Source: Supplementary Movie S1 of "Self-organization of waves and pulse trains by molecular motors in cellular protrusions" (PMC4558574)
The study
The authors combine live imaging of unconventional myosins in filopodia, thin actin-filled protrusions, with a mathematical model of motor transport. In the model, motors can walk along actin towards the protrusion tip, be carried towards the base by treadmilling actin while stalled, or diffuse freely.

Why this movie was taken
It is the basic live recording of two motors in the same filopodia. COS7 cells were co-transfected with myosin-XVa tagged with eGFP (green) and myosin-IIIa lacking its kinase domain tagged with mCherry (red); the kinase domain inhibits this motor's activity. The filopodia are induced by the transfection. Single merged two-colour view, spinning disk confocal, 100x objective, 37 °C, imaged 24 h after transfection. The printed clock runs from 0.46 to 544.31 s, about 9 min; the methods give one image every 5 s in general, and some frames in the file are repeats. Scale bar 2 µm.

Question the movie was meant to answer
How is each of the two myosins distributed along the filopodia, does this change over time, and do the two behave alike?

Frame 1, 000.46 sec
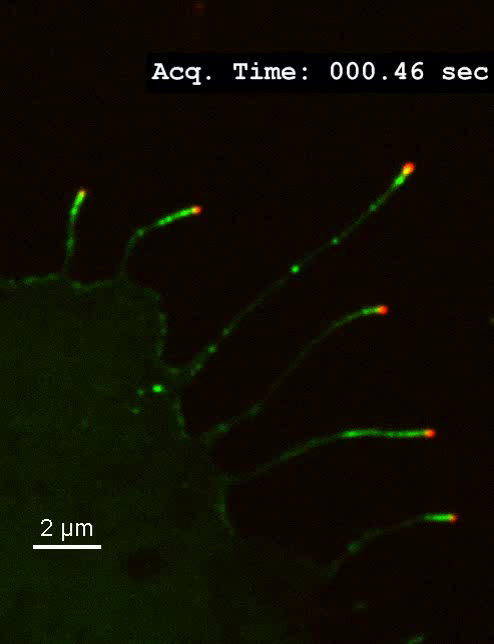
Each filopodium of this COS7 cell is a membrane tube that normally encloses a parallel actin bundle, with fast-growing barbed ends at the tip. Actin adds there while the bundle treadmills toward the cell body. Myosin-IIIa and myosin-XVa are barbed-end-directed motors, so walking carries them outward, while stalled motors still gripping actin ride the flow back and detached ones diffuse. Where each motor accumulates should reflect the balance of these movements, and following both in the same protrusions tests whether they strike the same balance. Deleting myosin-IIIa's kinase domain relieves inhibition of its motor.

The two motors are already sorted differently. Myosin-IIIa forms a compact cap at the tips of the six clear filopodia, with little detectable along their shafts. Myosin-XVa overlaps that cap only partly and extends behind it, from under 1 µm to about 2.5 µm in different filopodia. It also forms separate puncta along the longest shaft, plus a faint pool in the cell body and spots at its edge. The trailing zone could be a jam of stalled motors being carried rearward, but one frame cannot show direction: the puncta may be moving outward, inward or not at all. Actin is unlabelled, so its flow must be inferred.

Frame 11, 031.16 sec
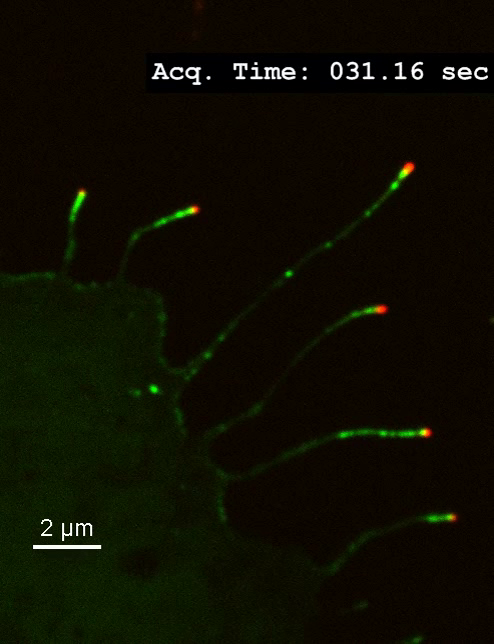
The actin bundle is probably acting as a slow conveyor toward the cell body, with clustered myosin-XVa as its cargo. Along the longest filopodium, myosin-XVa puncta near the tip, in mid-shaft and near the base all drift baseward steadily by about 0.2 µm in 31 s, roughly 7 nm/s, keeping their spacing. The tip stays put, so retraction of the whole protrusion cannot explain this. A shared speed fits stalled motors gripping one treadmilling bundle, and argues against free diffusion or independent walking. If so, actin must be adding at the tip at about the rate it flows back, leaving length unchanged. This answers the earlier question: these puncta move inward.

Myosin-IIIa keeps its cap at the same tip while the nearest myosin-XVa punctum pulls away behind it. Its outward walking, perhaps with retention at the tip, probably offsets the flow there. The conveyor is not confined to this protrusion: rear myosin-XVa clusters elsewhere slide about 0.15–0.3 µm baseward, fastest in the next longest filopodium at about 10 nm/s. Most tips hold still, but the tip of the filopodium with the longest myosin-XVa zone shifts back by about 0.1 µm.

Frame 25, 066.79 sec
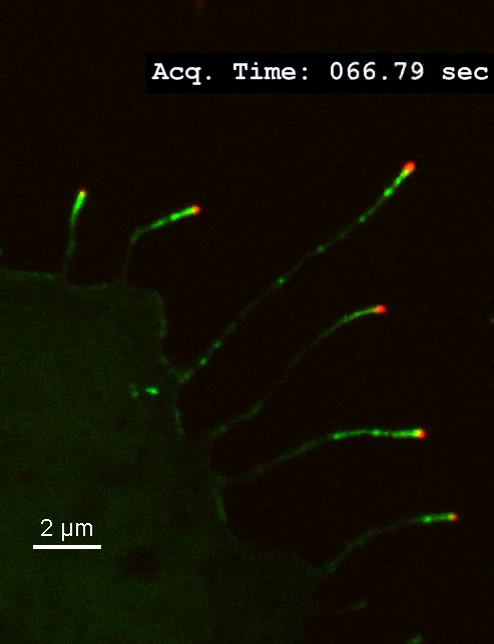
The same conveyor keeps running, and the tip appears to keep supplying it with myosin-XVa. In the longest filopodium the puncta move another 0.25–0.3 µm baseward in 36 s, about 7–9 nm/s, still nearly in step, while the myosin-IIIa cap does not move. The gap opening behind that cap does not stay empty: myosin-XVa fills it and a new small cluster resolves there. Motors probably reach the tip region, stall or jam, and are carried off with newly added actin. The mid-shaft punctum dims as it travels, through detachment, bleaching or a focus change.

The filopodium with the longest myosin-XVa zone behaves differently. Its tip retreats about 0.2 µm, and the zone's internal clusters and rear edge shift by a similar amount, so the zone's length is preserved. Actin addition there has probably slowed while rearward flow continues, shortening the protrusion. Myosin-IIIa nevertheless stays capped on the receding tip, so its localisation does not require a stationary tip.

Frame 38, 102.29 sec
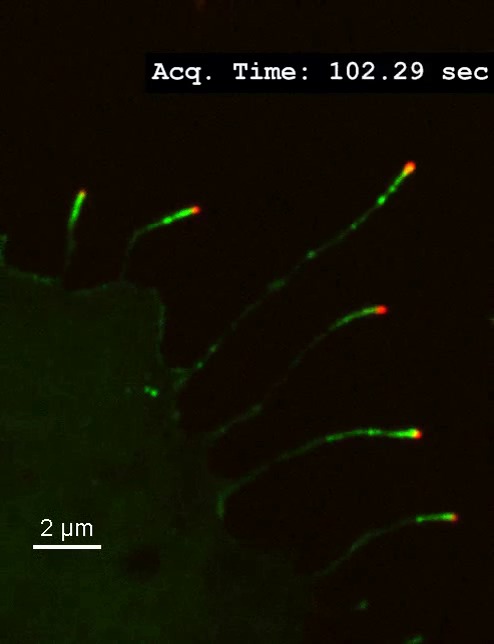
The rearward conveyor runs in every filopodium whose clusters can be followed. In two whose tips hold still, bright myosin-XVa clusters slide about 0.25 µm baseward in 36 s, roughly 7 nm/s, extending or spacing out the zone behind an unmoving myosin-IIIa cap. In the next longest filopodium the trail breaks up further: one cluster moves about 0.3 µm, roughly 9 nm/s, and by the end another resolves just behind the cap. In the filopodium that was shortening, the tip retreats only about 0.1 µm while its clusters move nearly 0.2 µm, so actin addition has probably partly recovered and the zone lengthens slightly.

In the longest filopodium, the distal three puncta travel 0.3 µm or slightly more, about 9 nm/s, and another small cluster separates behind the cap. The puncta nearest the base move only about half as far, which qualifies my earlier "in step" reading: the bundle may tilt, buckle or flow unevenly there. Between these groups, the mid-shaft punctum loosens from a compact spot into a broad smudge by about 80 s while its distal neighbour stays sharp. Its motors may be dispersing from actin, though local defocus remains possible.

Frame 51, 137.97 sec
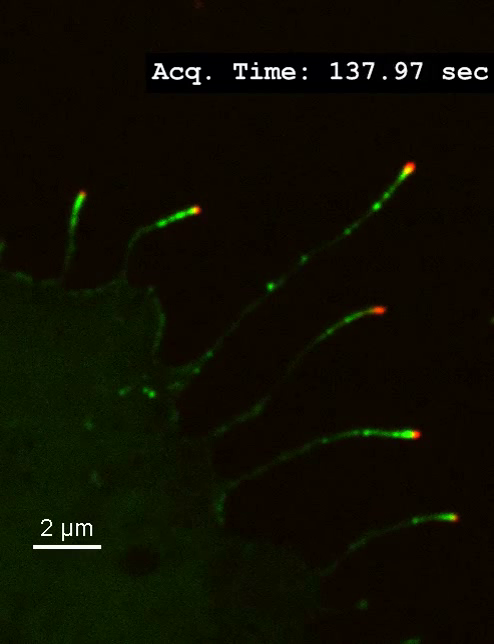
Baseward transport of myosin-XVa continues, but neighbouring filopodia now run it at different speeds. In the next longest filopodium, two myosin-XVa clusters draw away from the tip together, about 0.6 µm in 36 s or roughly 17 nm/s, keeping a 0.65 µm gap while the myosin-IIIa cap shifts by only about 0.05 µm. In the longest filopodium the conveyor is less than half as fast: its distal three puncta move 0.2–0.25 µm, about 6–7 nm/s, and those nearest the base about 0.16–0.19 µm, so the lag I noted there has narrowed. Clusters in the remaining filopodia slide 0.13–0.2 µm while their tips scarcely move. Tip actin addition probably balances rearward flow in each protrusion at its own rate.

The longest filopodium's mid-shaft smudge condenses by about 122 s into a bright, compact punctum that keeps drifting inward. This corrects my suggestion that its motors were dispersing: that stretch of shaft more likely left focus and returned, though reclustering cannot be excluded.

Myosin-IIIa remains capped throughout. In the short bent filopodium, myosin-XVa overlaps that cap increasingly from about 107 s, even as the cluster behind moves baseward. Fresh myosin-XVa is probably reaching the tip, although no single arrival can be followed.

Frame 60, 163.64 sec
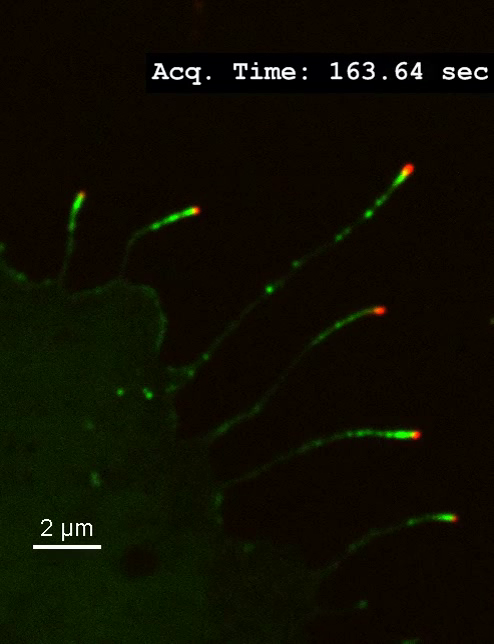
The longest filopodium's actin bundle is no longer behaving as one uniform conveyor. Its distal four myosin-XVa puncta slide about 0.3 µm baseward in 26 s, roughly 11–13 nm/s and faster than before, while the bright mid-shaft punctum and one nearer the base move only about 0.1 µm. The spacing at the junction therefore shrinks from about 1.3 to 1.1 µm, so "a single slow conveyor" would be too simple. The bundle may be buckling or tilting there, or the slower motors may be slipping or anchored. Tip retreat, under 0.1 µm and mostly late, explains only a little of the distal motion.

Behind its myosin-IIIa cap, myosin-XVa draws out into a longer streak, as expected if motors at the tip are being fed into the flow. In the next longest filopodium the paired clusters also slide about 0.3 µm, 11–13 nm/s, slower than before, so the two protrusions now flow at similar distal speeds. Elsewhere rear myosin-XVa clusters slide about 0.13–0.2 µm or slightly more behind tips that barely move, so the two motors still part ways: myosin-IIIa stays at the tip and clustered myosin-XVa leaves it.

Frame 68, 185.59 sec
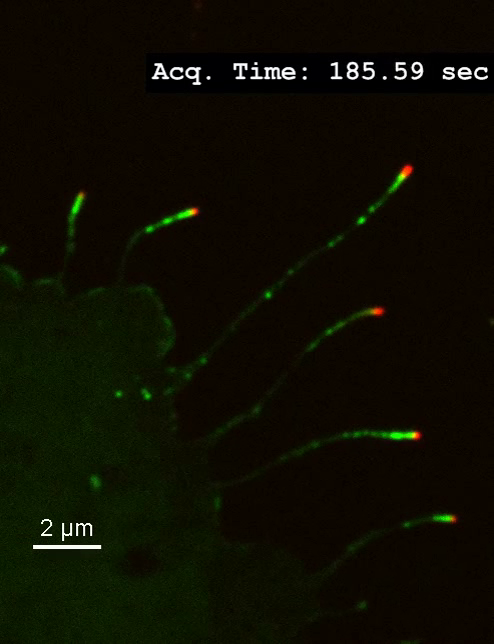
The longest filopodium's rearward flow keeps its two speeds, so the mismatch looks more like a lasting property of this shaft than a momentary lurch. The myosin-XVa puncta in its distal half slide about 0.3 µm baseward in 22 s, roughly 13–15 nm/s, while the mid-shaft punctum and those near the base cover only about 0.12–0.15 µm. The spacing at the junction shrinks further, from about 1.1 to 0.95 µm. Because the shaft also shifts slightly sideways there, bending or tilting out of focus could shorten the apparent path. Slower or slipping motors, or a locally uneven bundle, remain possible.

Myosin-IIIa stays capped on all six tips, which move inward by under 0.1 µm, little more than the spots in the cell body do, so true retraction is small at most. Behind the longest filopodium's cap, the myosin-XVa streak becomes beaded, probably because stalled motors leave in batches. In the next longest filopodium the paired clusters slide about 0.35 µm, roughly 15 nm/s, with their 0.6 µm spacing kept, so no such compression occurs there. Elsewhere, rear clusters slide about 0.1–0.2 µm.

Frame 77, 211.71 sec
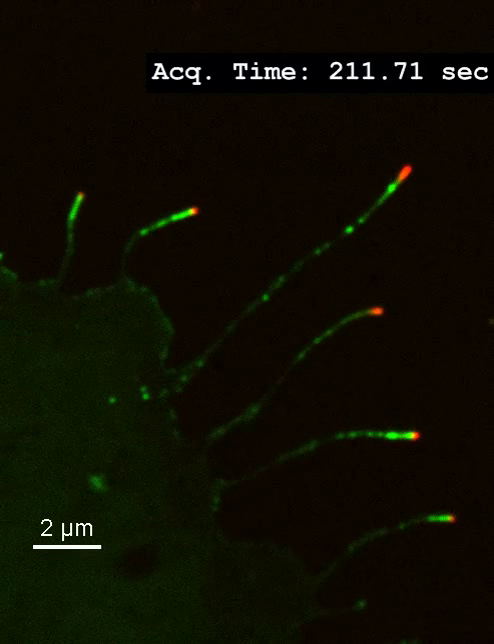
The longest filopodium's rearward flow is speeding up, and it carries a whole myosin-XVa cluster away from the myosin-IIIa cap. This cluster overlapped the cap's rear at first. From about 201 s it separates as a compact spot, ending roughly 0.4 µm or slightly more baseward. The next distal puncta slide about as far, 15–17 nm/s, in step with it, while the tip stays within 0.1 µm. The match suggests that motors at the tip joined the same conveyor, and tip actin addition has probably risen to balance the flow. The cap now holds little myosin-XVa, so resupply has not kept pace with this loss. Myosin-IIIa remains, and its cap extends slightly rearward.

The mid-shaft punctum moves only about 0.1 µm, narrowing the junction from 0.95 to 0.7 µm, so the two-speed mismatch is growing. The next longest filopodium's clusters slide about 0.45 µm, 16–17 nm/s, as fast as these distal puncta; elsewhere clusters slide 0.15–0.2 µm.

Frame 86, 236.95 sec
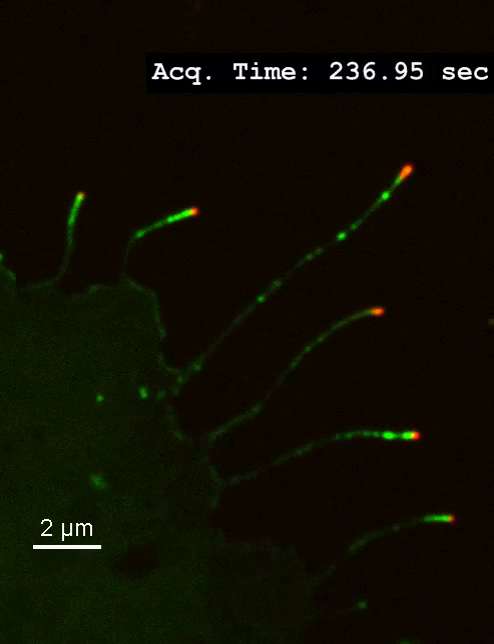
The fast conveyor in the longest filopodium eases, so the peak speed in my last note was brief. The myosin-XVa cluster that left the myosin-IIIa cap moves another 0.3 µm baseward in 25 s, about 12 nm/s, and the next distal puncta match it. Because the tip does not retreat, tip actin addition is probably still keeping pace. From about 217 s myosin-XVa begins to recover within the depleted cap, rising by roughly half. This is probably resupply by walking or by diffusion and capture. Only thin signal follows behind the cap, so no new large batch has formed there.

The bright mid-shaft punctum moves about 0.15 µm or slightly less, and its nearest distal neighbour now slows to nearly the same pace. Their gap shrinks more slowly while the one beyond it narrows. Slowing probably happens as clusters enter this stretch of shaft, by bending, tilt or slippage.

The next longest filopodium's clusters slide about 0.35 µm, 13–15 nm/s. In the filopodium with the longest zone, two myosin-XVa clusters resolve more clearly, one staying at the myosin-IIIa tip while the other slides about 0.1 µm baseward. The cell margin beside the longest filopodium also draws back slightly, although a focus change may contribute.

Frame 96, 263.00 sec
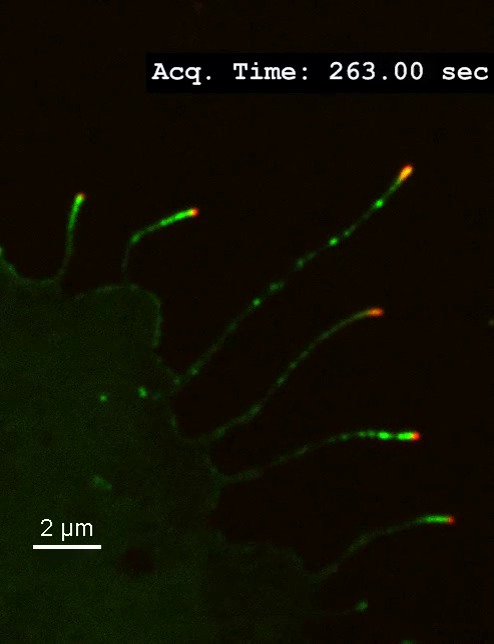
Myosin-XVa keeps refilling the longest filopodium's tip while the conveyor carries the previous batch away. The myosin-XVa signal within the myosin-IIIa cap continues the rise that began earlier and is about 60% brighter by 263 s, while no other tip gains comparably. This gradual recovery fits outward walking, or diffusion followed by capture, although no individual arrivals can be followed. The new motors have not yet left as a compact cluster; only a thin trail links the cap to the batch that separated earlier. That batch and the next distal puncta slide another 0.3 µm baseward in 26 s, about 11–12 nm/s, while the tip retreats by under 0.1 µm. The mid-shaft punctum and its nearest distal neighbour move only 0.12–0.16 µm, keeping their 0.65–0.7 µm gap, while the gap beyond narrows from about 1.25 to 1.05 µm. This strengthens the idea that clusters slow on entering this stretch, whatever the cause.

In the next longest filopodium the opposite happens: its clusters quicken to about 0.6 µm in 26 s, roughly 23–25 nm/s, as they near the base, twice the longest filopodium's distal speed. The tip hardly moves, so shortening cannot explain it. Local actin flow may be faster, or the bundle may bend or slide. In the other filopodia, clusters slide about 0.15–0.2 µm behind nearly stationary myosin-IIIa caps.

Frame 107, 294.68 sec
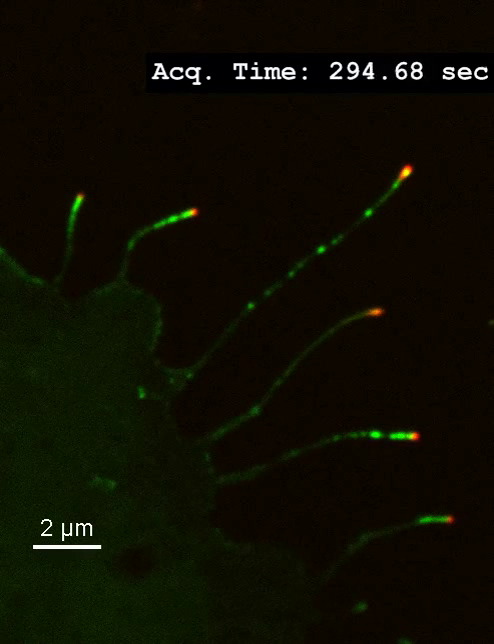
In the longest filopodium, refilled tip myosin-XVa now seems to be entering the conveyor. Myosin-XVa stays concentrated within the myosin-IIIa cap while the trail behind brightens, and a small bead begins to resolve there by the end. This suggests that stalled motors are leaving gradually, not yet as a large batch. The tip does not measurably move as the distal puncta slide about 0.4 µm baseward in 32 s, 12–14 nm/s, so tip actin addition probably still balances the flow.

The mid-shaft punctum moves only about 0.2 µm and its nearest distal neighbour slightly more. The gap beyond narrows from about 1.05 to 0.9 µm, so clusters still slow on entering the same stretch.

In the next longest filopodium, the fast clusters run on toward the base, the rear-following one covering about 0.65 µm or roughly 21 nm/s. They dim as they go, and the leading one is lost before the bend near the base at about 287 s. Its motors may be detaching or spreading, though defocus is possible. In the filopodium with the longest myosin-XVa zone, the rear cluster slides about 0.23 µm, widening its gap from the tip cluster beneath a still myosin-IIIa cap. From about 279 s a spot in the cell body fades and the margin looks reshaped, probably partly through a focus shift.

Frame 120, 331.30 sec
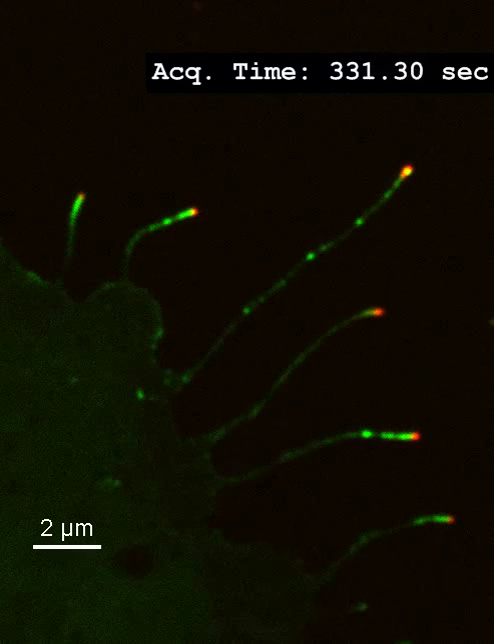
In the longest filopodium, stalled myosin-XVa leaves the tip as small beads while the tip keeps its own supply, which supports the gradual release I suggested last time. The bead that was beginning to resolve slides about 0.37 µm baseward in 37 s, roughly 10 nm/s, in step with the next distal puncta. By the end, another faint bead appears between it and the myosin-IIIa cap. Myosin-XVa within the cap stays strong, so resupply probably keeps pace with loss, and the unmoving tip still implies balanced actin addition.

Distal flow has eased slightly, from 12–14 to 10–11 nm/s. The mid-shaft punctum and its nearest distal neighbour still move only about 0.2 µm, and the gap beyond narrows from 0.9 to 0.7 µm.

In the filopodium with the longest myosin-XVa zone, the rear cluster and the back edge of the tip-linked streak both shift about 0.27 µm baseward. The streak's front stays at the myosin-IIIa cap, so it lengthens as motors are probably fed into the flow.

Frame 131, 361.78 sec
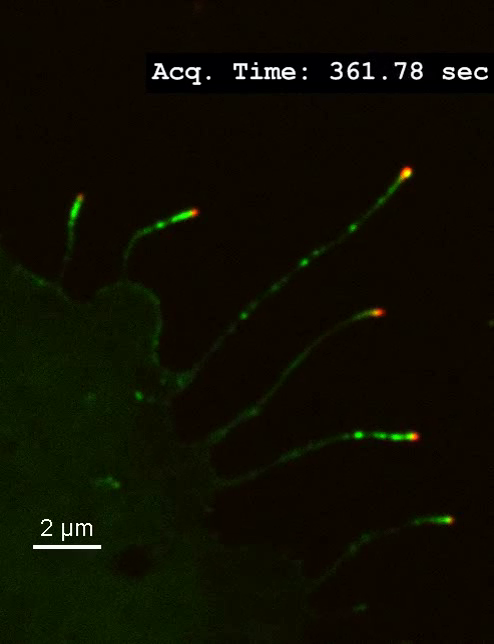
Myosin-XVa keeps leaving the longest filopodium's tip in small batches. Two beads are now resolved behind the myosin-IIIa cap, about 0.4 µm apart, and the leading one slides about 0.27 µm baseward in 30 s. The cap still holds strong myosin-XVa signal, so resupply probably continues to match loss.

The distal puncta move with that bead at 8–9 nm/s, so rearward flow has eased again from 10–11 nm/s and is back near its early rate. The tip shifts inward by only about 0.06 µm, so tip actin addition has probably slowed alongside the flow; otherwise the filopodium would have lengthened. The mid-shaft punctum moves about 0.16 µm, so the speed mismatch persists but is smaller.

In the filopodium with the longest myosin-XVa zone, the rear cluster slides about 0.25 µm while its tip-linked streak becomes more beaded, and the short bent filopodium's rear cluster moves similarly. Myosin-IIIa stays capped on all six tips, so the two motors' different behaviour does not depend on the faster flow seen earlier.

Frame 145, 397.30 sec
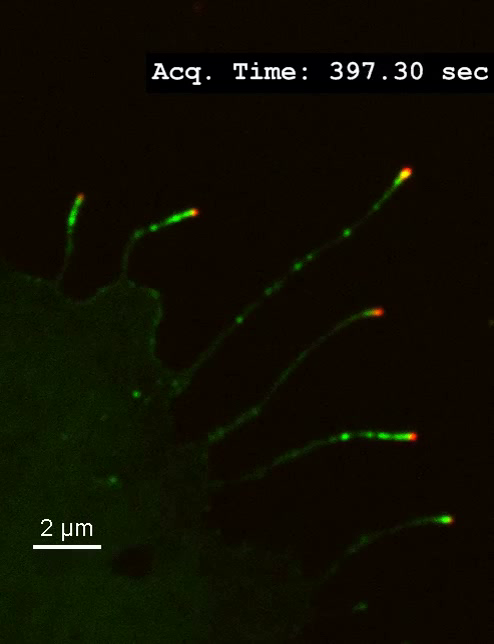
Rearward flow again changes in opposite directions in neighbouring filopodia, so it seems to be set separately in each. In the longest one the conveyor slows: myosin-XVa puncta from the distal shaft to mid-shaft all slide about 0.2 µm baseward in 36 s, roughly 6 nm/s, with nearly constant spacing. The two-speed mismatch has thus almost vanished as the distal flow eased, so my earlier view that it was a lasting property of this shaft was too strong; it seems to accompany fast flow.

In the filopodium with the longest myosin-XVa zone, flow does the opposite. Its rear cluster and the next bead move about 0.4 µm, or 11 nm/s, up from about 8. Its tip hardly moves, so actin addition there has probably risen too.

Behind the longest filopodium's myosin-IIIa cap, a thicker myosin-XVa trail builds up, probably the next batch. In the lowest filopodium, the myosin-XVa trail fades to a compact tip spot, through detachment or defocus. Myosin-IIIa remains at the tips.

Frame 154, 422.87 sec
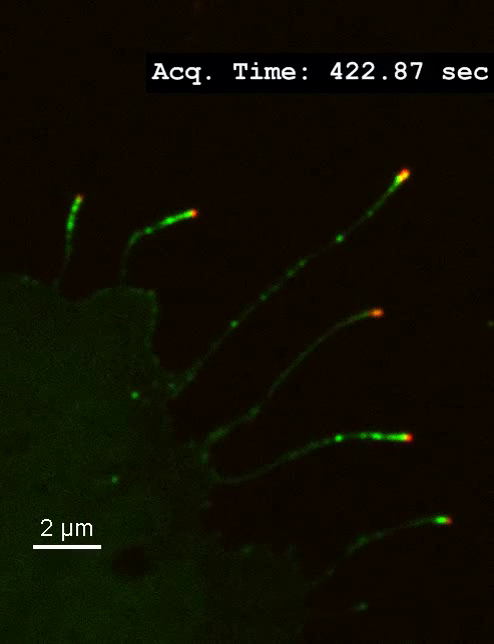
The longest filopodium's rearward flow picks up again, so its speed probably fluctuates rather than running down. Its distal and middle myosin-XVa puncta slide about 0.25–0.3 µm baseward in 26 s, roughly 10–11 nm/s, up from 6. The punctum nearest the base covers only about 0.2 µm, and this modest return of the lag fits its link with fast flow. The tip retreats by under 0.1 µm, so tip actin addition probably offsets most of the flow. The trail there lengthens, with myosin-XVa still strong at the cap's rear.

In the filopodium with the longest myosin-XVa zone, flow eases to about 8 nm/s and the tip backs up by about 0.13 µm. Actin addition has probably fallen further than the flow, so the zone barely lengthens.

In the lowest filopodium, the compact myosin-XVa spot slides about 0.15 µm while the tip hardly moves, exposing more of the myosin-IIIa cap. Thus even a tip-held myosin-XVa cluster can join the flow and leave myosin-IIIa behind.

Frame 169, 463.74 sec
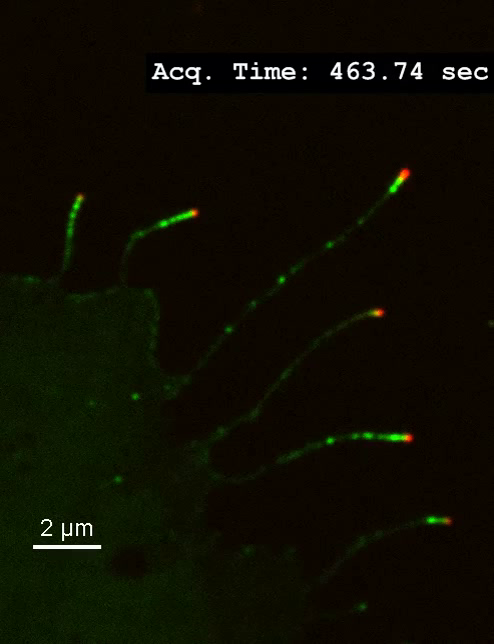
In the longest filopodium, the conveyor carries a new compact myosin-XVa batch out from under the myosin-IIIa cap, while the tip stays still. This cluster overlapped the cap's rear at first; it stands out by about 433 s, then slides roughly 0.25 µm baseward in the next 30 s. The older distal puncta match that speed, about 9 nm/s, so stalled motors from the tip have probably joined the same treadmilling bundle, with actin addition balancing its flow. Unlike the earlier large release, this one happens at moderate flow, so a surge is not required. Some myosin-XVa still links cluster and cap.

The punctum nearest the base covers only about 0.24 µm in 41 s, against 0.32–0.39 µm farther out, so the basal lag persists.

The lowest filopodium's myosin-XVa cluster also slides about 0.3 µm, now clearly behind its unmoving myosin-IIIa cap, with fainter myosin-XVa probably refilling the gap. In the filopodium with the longest zone, the rear cluster moves similarly, about 7 nm/s, but the tip no longer backs up, suggesting that actin addition has recovered.

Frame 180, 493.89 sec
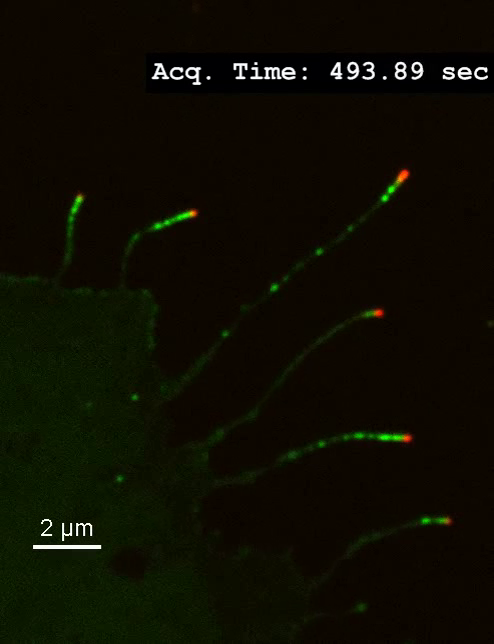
The longest filopodium's rearward flow speeds up again, and a second myosin-XVa batch follows the first out of the tip. The earlier batch slides about 0.36 µm baseward in 30 s, and the next two puncta match it at about 12 nm/s, up from 9. Behind it, motors that overlapped the myosin-IIIa cap's rear resolve into a distinct bead and move about 0.27 µm. Because the tip retreats by only about 0.05 µm, tip actin addition has probably risen with the flow. The cap is left with much less myosin-XVa, so loss now seems to outpace resupply.

The punctum nearest the base moves only about 0.16 µm, so the basal lag widens as flow quickens, strengthening that link.

In the next longest filopodium, myosin-XVa also shifts from beneath the myosin-IIIa cap to just behind it. Flow still differs between protrusions: the rear cluster of the longest zone quickens to about 10 nm/s, while the lowest filopodium's slows to about 5 nm/s.

